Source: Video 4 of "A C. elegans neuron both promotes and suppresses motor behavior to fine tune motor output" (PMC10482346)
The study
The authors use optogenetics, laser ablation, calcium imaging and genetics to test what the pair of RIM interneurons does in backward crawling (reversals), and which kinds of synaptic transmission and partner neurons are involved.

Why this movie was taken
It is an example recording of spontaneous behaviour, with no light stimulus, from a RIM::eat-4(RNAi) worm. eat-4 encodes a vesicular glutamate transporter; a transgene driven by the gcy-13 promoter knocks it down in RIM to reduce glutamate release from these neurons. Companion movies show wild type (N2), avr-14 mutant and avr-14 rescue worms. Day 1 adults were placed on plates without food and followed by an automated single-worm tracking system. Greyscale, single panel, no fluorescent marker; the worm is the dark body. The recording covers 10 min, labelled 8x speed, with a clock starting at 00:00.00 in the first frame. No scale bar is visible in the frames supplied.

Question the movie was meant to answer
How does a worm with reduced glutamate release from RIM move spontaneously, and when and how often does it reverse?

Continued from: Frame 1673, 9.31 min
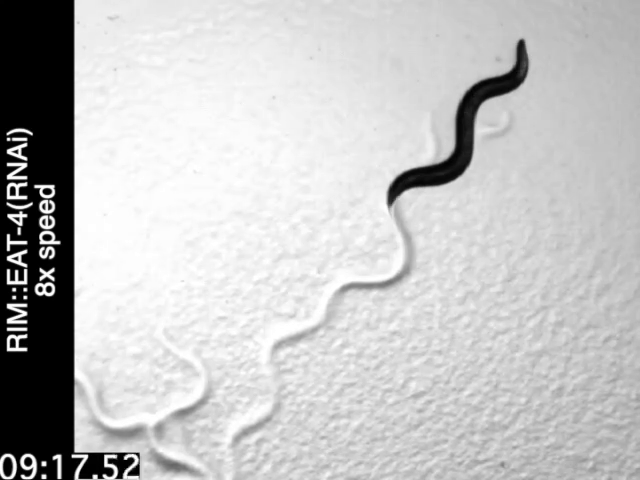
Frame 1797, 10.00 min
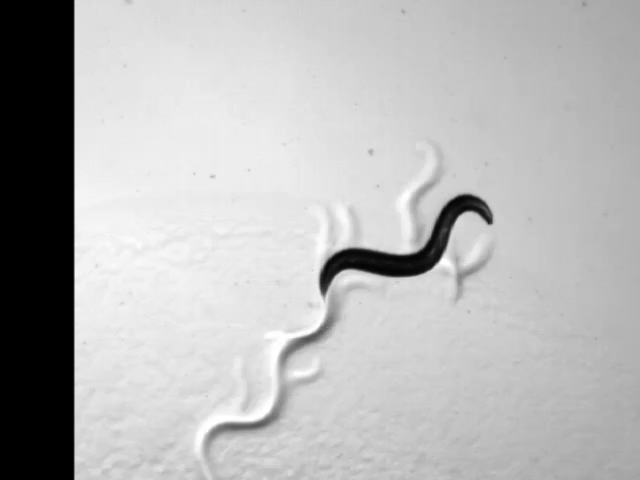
The worm's backward program keeps firing and giving way to forward drive, so it gains less than one body length in 42 s. Six retreats occur, at about 561, 569, 576, 586, 592 and 595 s. Most cover an eighth to a quarter of a body length, and the deepest, at 585-587 s, about two fifths. The body slides back along its track in each, so AVA and the A-type motor neurons probably drove true backing rather than head sweeps. By 592 s the head has left a branch about a third of a body length long and points nearly at right angles to it. A fresh Y-shaped mark at 600 s shows further redirection. SMD and RMD probably aim the head after each retreat, turning the course without an omega.

The front stayed on smooth agar, so roughness cannot readily explain the stuttering. In other work off-food local search lasts about 15 min, and loss of RIM glutamate during it makes reversals more frequent and shorter (PMC8570696). The pattern here fits that, though one worm cannot separate the knockdown from individual variation.

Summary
Forward crawling (probably AVB and B-type motor neurons) competes with backing (probably AVA and A-type), while head motor neurons steer; RIM acts among these circuits through tyramine, gap junctions and, here, reduced glutamate. In the first minute the worm linked reversals to omega-like turns three times, after backing about 0.3, 2.2 and 0.5 body lengths. Further long reversals came at 85-92 s (1.7 body lengths), 104-108 s (0.9) and 148-153 s (1.2), the last two leading into turns. Turns also followed near 186 and 208 s. From about 210 s no reversal clearly exceeded half a body length: forward drive kept recovering from short backups, on plain agar to 286 s and on rougher agar after about 305 s. Repeated backups at 414-441 s ended in a right-angle change of course, and two incomplete coils followed at 461-475 s. Between 485 and 523 s the worm backed six separate times; a forward push then led into a self-crossing turn and a fast run. Short retreats continued to 600 s.

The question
This worm moves in coordinated waves and reverses very often: about 60 reversals of at least a tenth of a body length in 10 min, roughly six per minute, median about a quarter of a body length, nine in ten no longer than half. Reversals of about a body length or more are confined to the first 155 s. In the companion N2 movie the same measurement finds only about 20 reversals, median about three quarters of a body length, with long ones continuing past 8 min. The avr-14 movie lies nearer this worm in reversal number (about 40) and length. Counts are approximate, because coiled frames are left out and head-tail assignment in the companions was automatic. The direction agrees with other work, in which removing RIM glutamate made spontaneous reversals more frequent and shorter while leaving their coupling to omega turns normal (PMC8570696). One worm per genotype cannot prove the cause.

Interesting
First, backing starts easily but is seldom held, on both plain and rough agar. Weak RIM glutamate could fail to stabilise the backward state; the pattern is fairly certain, the cause is not. Image AVA and RIM calcium in freely moving N2, RNAi and avr-14 worms, comparing reversal durations and intervals.

Second, the head coils deeply after only brief backups, at 186 s and 461-475 s, and at 528-531 s after a forward push. Steep bending may need no long reversal. Confidence is good for the sequence, low for the mechanism. Image or silence SMD and RIV, and test tyramine-deficient tdc-1 mutants, whose reversal-omega coupling is reduced in other work (PMC8570696).

Third, the worm makes one brief reversal at the rough-agar border at 298 s, then crosses. It may sense texture, moisture or chemistry, but similar backups occurred on plain agar, so confidence is low. Test N2, RNAi and mec-4 touch mutants on patterned agar of matched composition.

